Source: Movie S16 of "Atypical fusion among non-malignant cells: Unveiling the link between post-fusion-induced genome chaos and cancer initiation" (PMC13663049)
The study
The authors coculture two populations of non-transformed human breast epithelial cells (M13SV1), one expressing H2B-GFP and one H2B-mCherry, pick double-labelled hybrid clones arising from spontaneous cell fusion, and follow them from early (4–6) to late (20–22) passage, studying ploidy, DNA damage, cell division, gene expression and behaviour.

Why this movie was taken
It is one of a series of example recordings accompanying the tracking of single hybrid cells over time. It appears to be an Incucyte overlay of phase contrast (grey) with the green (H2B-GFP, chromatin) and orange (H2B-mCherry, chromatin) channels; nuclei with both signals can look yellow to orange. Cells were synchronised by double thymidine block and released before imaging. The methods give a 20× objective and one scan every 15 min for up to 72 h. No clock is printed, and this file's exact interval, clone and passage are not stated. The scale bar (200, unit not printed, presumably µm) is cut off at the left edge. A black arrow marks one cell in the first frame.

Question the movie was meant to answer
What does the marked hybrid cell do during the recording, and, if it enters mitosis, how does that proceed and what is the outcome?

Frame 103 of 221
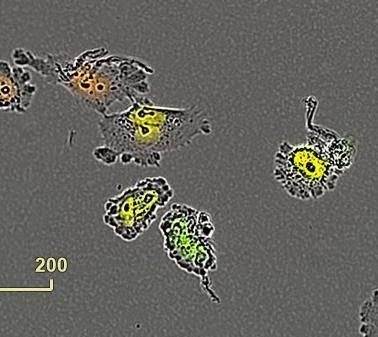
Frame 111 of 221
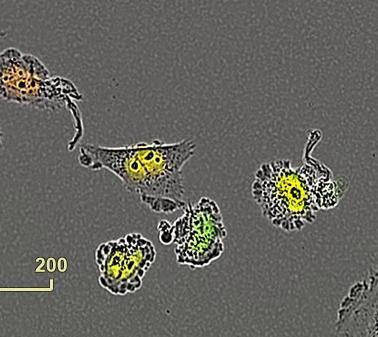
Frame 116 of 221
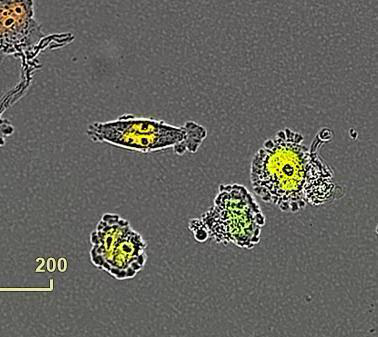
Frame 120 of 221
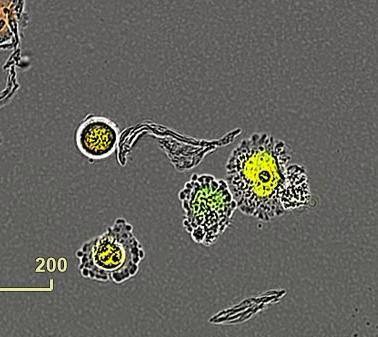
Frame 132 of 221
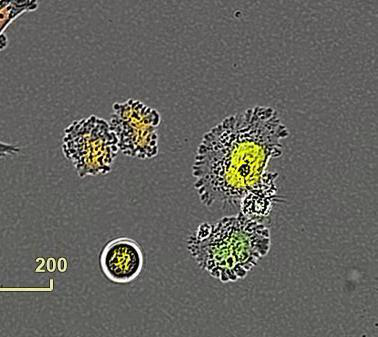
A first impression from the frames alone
The undivided hybrid grows a wide nucleus with one dominant nucleolus-like body while its neighbours cycle. Seen: several nucleolus-like gaps at frame 1 become one prominent body by frames 103-143, and the nuclear outline ends wider than at the start, with no plate or furrow. The cell keeps crawling. Inference: this fits an endocycle or a senescence-like arrest with nucleolar fusion. Flattening alone widens a nucleus, and other cells in the field also become flatter late in the movie, so growth in DNA or volume is not shown.

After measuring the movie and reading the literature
Undivided hybrid's nucleus enlarges around one dominant nucleolus
One marked fused breast cell is not seen to divide while its neighbours do; after a long rounded spell its nucleus grows to about twice its earlier area and one large nucleolus-like body comes to dominate, and the identical recording appears in the paper under another number as a cell that underwent an endocycle.

First, the limits: DNA content, S-phase and senescence markers cannot be read from this movie, so an endocycle is not shown. This is one marked cell.

What is seen. The marked hybrid is not seen to divide, whereas 3 of 3 neighbour mitotic roundings end in two daughters (a check and supplied stills). Its nucleus covers 1358 px2 at frame 1, about 1000 as the cell contracts, and 1900-2050 late. Four or five visible nucleoli give way to one dominant body: the largest chromatin gap is 106-206 px2 in 21 of 21 sampled frames from 115 to 215, against at most 67 px2 in late neighbours. 'Exactly one' is too strong: only 8 of those 21 frames have a single detected gap, debris adds gaps, and the detector misses small nucleoli.

The first reader passed over frames 33-80, when the cell is rounded and blebbing. Nuclear colour reaches the halo region in 8 of 8 sampled frames but not in 5 of 5 neighbour mitotic frames, and a nucleolus-like gap is visible at frames 57-64. Failed mitosis in S8 looks different. Slippage is unlikely, not excluded.

Growth or flattening? Red brightness rises as area grows, which argues against flattening alone. But green barely exceeds frame 1 and its mean falls, and one orange neighbour's red proxy also rises about 2.1-fold. A twofold rise would fit a single S phase followed by arrest. I therefore put endocycle-type growth at about 45% and arrest with growth at about 30%.

Other movies. S6, captioned endocycle, grows 3.6-fold without division from frame 40 but keeps several nucleoli. S9, by eye, also keeps more than one. A single nucleolus repeats in 0 of 2 independent recordings, so it is not a mark of endocycling here. The long rounding is a candidate cause, untested. Published work gives precedents: nucleoli merge through the ordinary cycle and on actin disruption.

The source. All 221 of 221 frames are identical to S7, captioned 'Hybrid cell underwent endocycle'; S16 is captioned 'Binucleated hybrid cell divides tetrapolar', which I did not see. Growth and the endocycle reading are thus already the authors' own. Fig. S1 plots population nuclear growth; the main figures could not be opened. The nucleolar change was not found in their text, is of a known kind, and rests on one cell.

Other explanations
1. Arrest with growth (G2 arrest after one S phase, or senescence-like, after thymidine block): about 30%. For: large flat cell, no division, and the modest rise in signal. Against: no decisive evidence; not separable here.
2. Mitotic slippage during frames 33-80: about 15%. For: long rounding, several nucleoli before and one dominant after. Against: colour reaches the cell edge in 8 of 8 frames unlike 5 of 5 neighbour mitotic frames; gap at frames 57-64; S8's failed mitosis rounds cleanly and ends multilobed. Phase texture limits this.
3. Flattening alone: about 10%. For: strong spreading; neighbour nuclei also enlarge; mean green falls from frame 1. Against: mean red rises from 72 to about 105-118 at frames 115-213 as area grows.
4. Uptake of the attached dying cell: low. Debris stays outside or on top to the end.

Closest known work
PMC13663049 (source, opened in passages): nearest; the same recording as S7, already called endocycle. Left as new: only the change to one dominant nucleolus after rounding, in one cell.
PMC11018602 (opened in passages): a single nucleolus forms in adipose stem cells on differentiation, and cytochalasin D promotes nucleolar fusion. Same: fewer, larger nucleoli with cytoskeletal change. Differs: those nuclei shrink; no actin test here.
PMC6879204 (opened in passages): HeLa nucleoli become fewer and larger through the cell cycle to G2/M, so ordinary interphase coalescence may suffice.
PMC12871375 (opened in passages): drug-treated breast cancer cells form large mononucleate polyploid cells by endocycling or slippage, shown with biosensors that are absent here.
PMC9957731 (abstract only): time-lapse of giant cancer cells formed by endoreplication and endomitosis.

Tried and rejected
Raw colour integration for frames about 25-100: phase texture blacks out colour and the total falsely halves. Single tracker points in the rounded phase: the tracker was off the cell at frame 29. Automatic hole counts as nucleolar counts: they miss small neighbour nucleoli visible by eye, so only the largest hole is used. Micrometre calibration: scale bar cut off. S7 as a replicate: same file.

